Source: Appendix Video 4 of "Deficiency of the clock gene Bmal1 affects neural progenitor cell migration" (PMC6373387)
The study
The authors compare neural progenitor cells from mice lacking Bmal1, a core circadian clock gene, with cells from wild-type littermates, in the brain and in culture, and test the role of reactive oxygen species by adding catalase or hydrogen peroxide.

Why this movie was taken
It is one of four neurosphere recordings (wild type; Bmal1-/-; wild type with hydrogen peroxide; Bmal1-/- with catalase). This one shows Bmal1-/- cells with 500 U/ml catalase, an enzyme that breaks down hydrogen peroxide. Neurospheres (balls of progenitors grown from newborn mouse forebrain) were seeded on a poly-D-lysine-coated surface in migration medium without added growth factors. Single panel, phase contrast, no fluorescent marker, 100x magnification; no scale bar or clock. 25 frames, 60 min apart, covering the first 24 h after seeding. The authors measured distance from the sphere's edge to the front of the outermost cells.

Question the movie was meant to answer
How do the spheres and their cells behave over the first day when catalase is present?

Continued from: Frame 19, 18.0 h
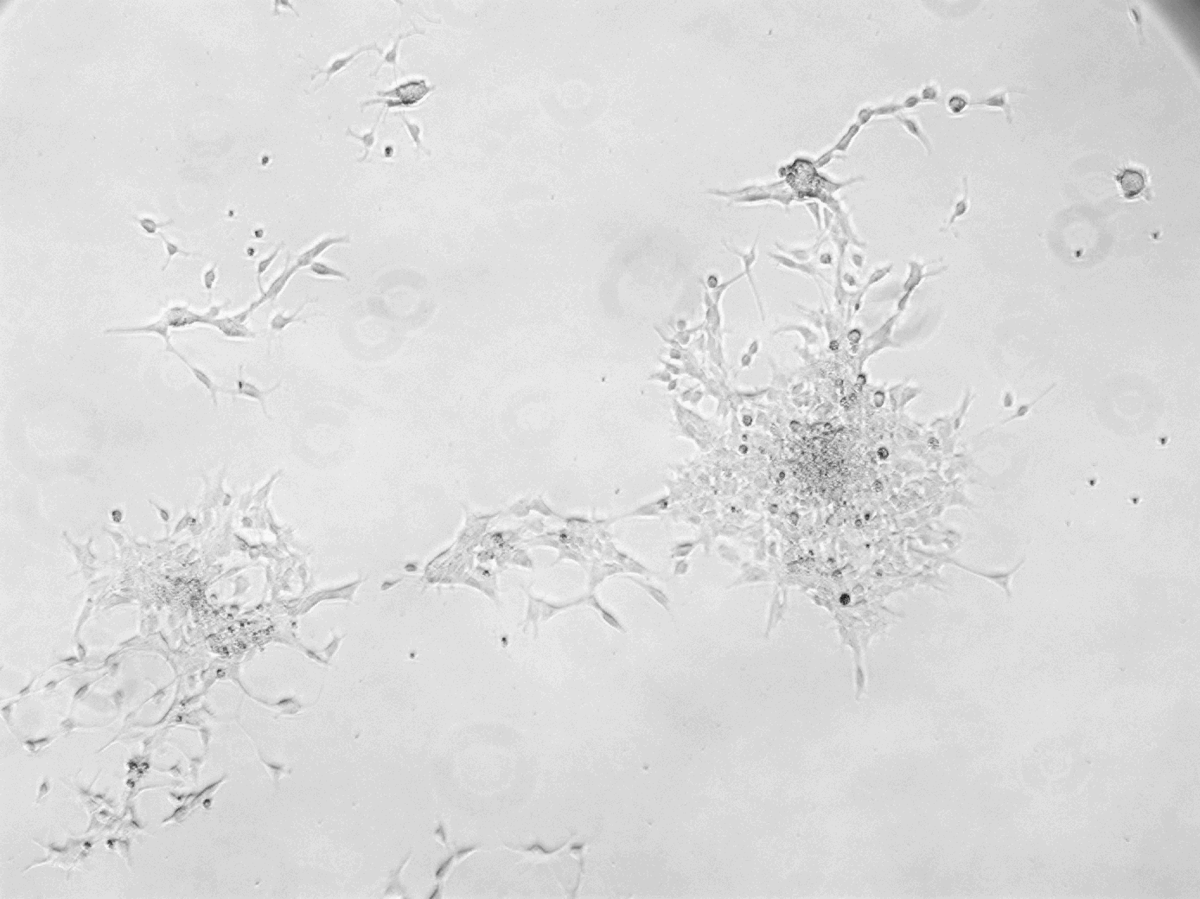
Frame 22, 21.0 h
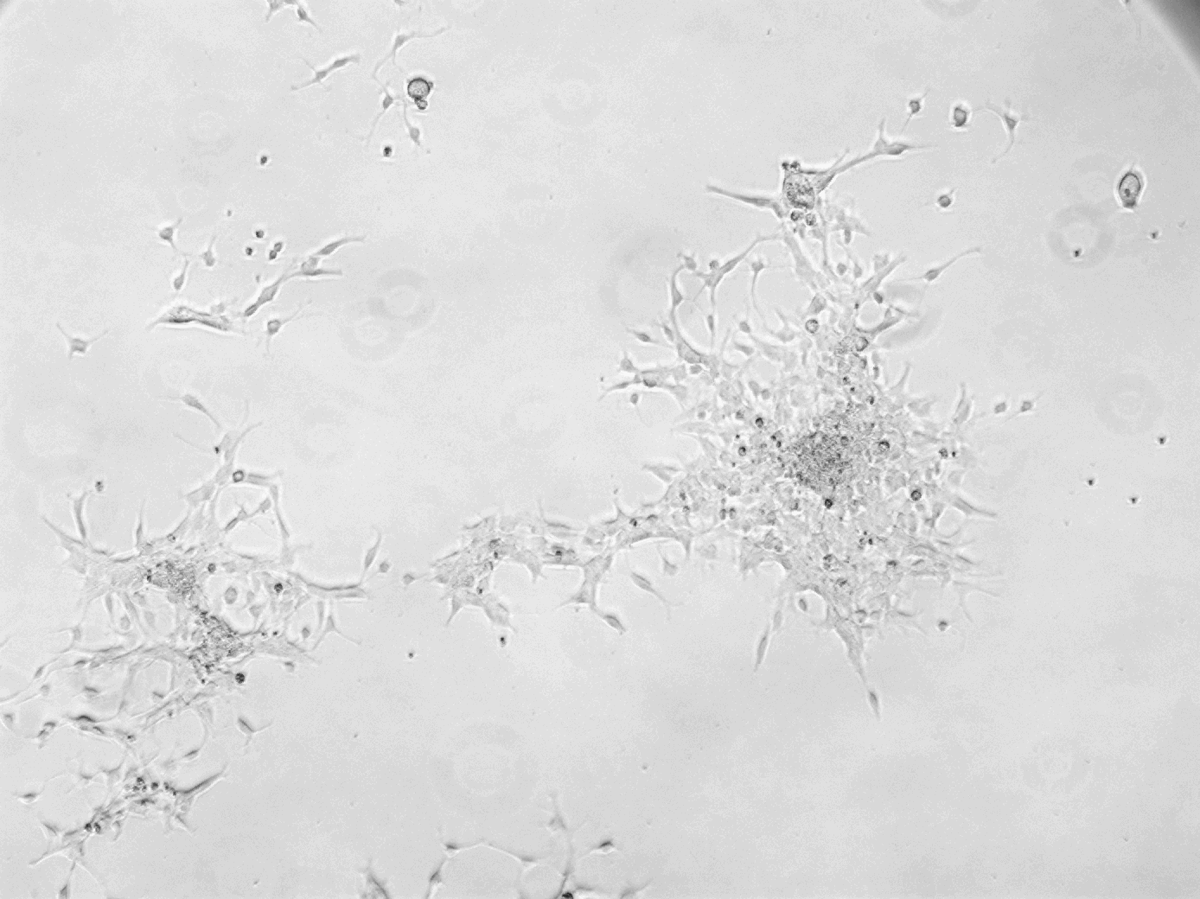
The spread groups are now fusing. Between 18 and 20 h progenitors fill in the fine strand between the middle group and the largest sphere, making a band several cells wide, so a first contact has become a shared route. On the largest sphere's flank, a branched cell's process reaches the upper-right sphere's bridge by 20 h. By 21 h a cord of cells encloses an open loop there, probably held in tension between its junctions. The largest sphere's thick core barely changes.

Not every contact forms or lasts. The middle group and left sphere still don't join. The upper patch has lost its lower branch, and the upper-right sphere's outer chain shortens toward it, stranding its outer cells.

Small groups keep recompacting: the small upper sphere pulls in its processes and is round by 21 h. The far-right cluster pushes out short processes at 19 and 20 h but is a compact oval again by 21 h, so it tests the substrate without spreading. The free cell from the long tether has stayed rounded since 19 h; failed grip or death seems likelier than ordinary mitosis.

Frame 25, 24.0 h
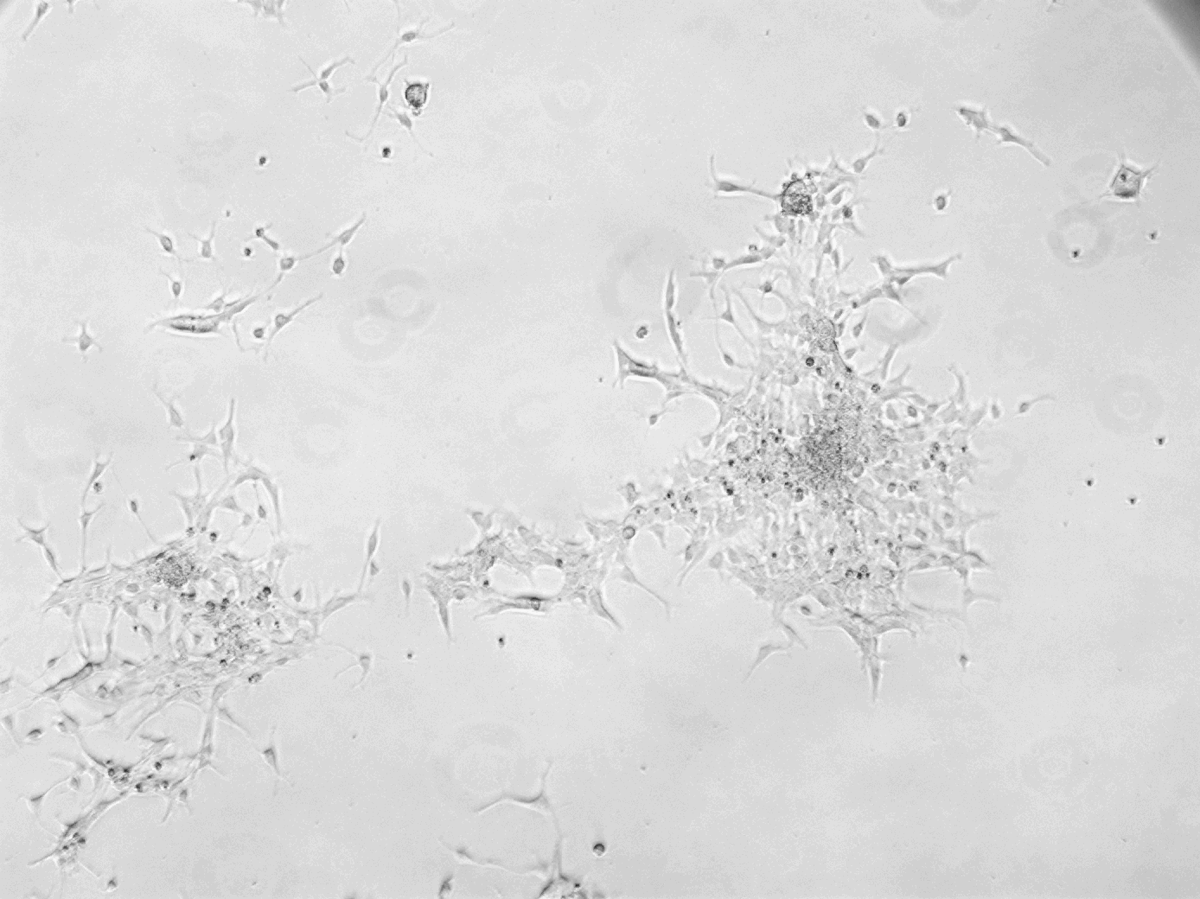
The fused groups are now remodelling more than expanding, probably because contractile cells keep pulling on shared contacts. Under the middle group, cells close a cord around an open gap by 22 h; the gap then narrows. The band to the largest sphere thins and fills with small rounded cells by 23 h. Similar cells multiply around the core; death, division or poor spreading could each explain them.

On the upper flank, the looped cord frays and breaks by 24 h, leaving a lone spindle cell and a stout, taut arm. A dense clump gathers within the bridge by 22 h and persists. The upper-right sphere stays balled while the left sphere loses its second core.

The far-right cluster puts out corner processes on several sides by 24 h, more than in its earlier brief attempts, so a cluster balled up since 4 h kept the ability to regrip. A rounded cell stranded from the outer chain respreads by 22 h beside a spindle-shaped neighbour. The cell freed from the long tether is a different one and stays rounded, about five hours by now, so failed grip or death remains likelier for it.

After a day with catalase, Bmal1-/- cells remain motile and adhesive; this movie alone can't credit catalase.

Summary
Neurosphere behaviour reflects a contest: cell-cell adhesion and contractility hold progenitors together, while substrate grip and crawling pull them apart. From 0 to 3 h, spindle-shaped cells leave the smaller spheres. Whole spheres also slide, probably through traction from attached cells, and this sliding draws out several long tethers. The largest sphere sheds few cells at first, then releases them around most of its rim by 6 h.

Between about 6 and 8 h the three larger spheres lose their sharp rims, and collective spreading takes over until about 12 h: the middle and left spheres flatten, and the largest feeds cells from its thick core into a broad skirt. A chain already links the left and lower-left spheres by 5 h; by 12 h a direct bridge links the largest to the upper-right sphere, and from 18 to 21 h a fine strand to the middle group widens into a band. Tension keeps reshaping these groups into arcs, cords and loops, while several small clusters ball up again. From 21 to 24 h remodelling outweighs expansion, and small rounded cells accumulate around the largest core.

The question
Partly answered. The movie clearly shows that catalase-treated Bmal1-/- progenitors attach, emigrate singly (0 and 3 h), spread collectively (12 h), and form joined but still remodelling networks (18 and 24 h). It can't show whether catalase caused or improved any of this, because it has no untreated or wild-type panel and no peroxide readout. In the paper's companion recordings, the largest sphere has a skirt by about 8 h in untreated Bmal1-/- cells, as here, and by about 12 h in wild type; all four recordings show spreading and joined groups. With one field each, and different sphere sizes and spacing, these times can't separate genotype or catalase effects.

Edge-to-front distance is easiest to interpret before about 6 h, though sphere sliding already contributes. Later, edges dissolve, groups join, and cells enter from outside the field, so the front's origin becomes uncertain. Without cell tracking or a division marker, migration can't be fully separated from proliferation.

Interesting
1. Spreading is reversible. The far-right cluster balls up at 4 h, extends brief processes at 15 and 19 to 20 h, then regrips on several sides by 24 h; the upper-right and small upper spheres also recompact. I am confident of the behaviour; small groups may lose grip to contractility. Test with myosin inhibition, traction-force imaging and stronger coatings.

2. Cells bridge neighbouring spheres from 5 h, and the bridge to the upper-right sphere changes from strand to beaded line to braid (11 to 18 h). It may guide chain-like migration, as in postnatal neuroblasts that use each other to move (PMC8583928), but attraction between spheres is unproven. Confidence is high for contact, low for guidance. Track labelled cells from differently marked spheres, vary spacing, and block N-cadherin.

3. Small rounded cells gather in the lower-left group by 8 to 9 h and multiply over the largest sphere's sheet, from roughly 6 outside its core at 12 h to 16 at 15 h and about 30 by 24 h, while the sheet also grows. They could be dying, dividing or poorly spread. Single cells show more than one fate: the two-lobed cell that respread by 3 h favours division, another stayed small and dark from 13 h on, which favours death, and a stranded one respread at 22 h. Confidence is high for accumulation, low for cause. Combine a live caspase reporter with a nuclear marker, with and without catalase.

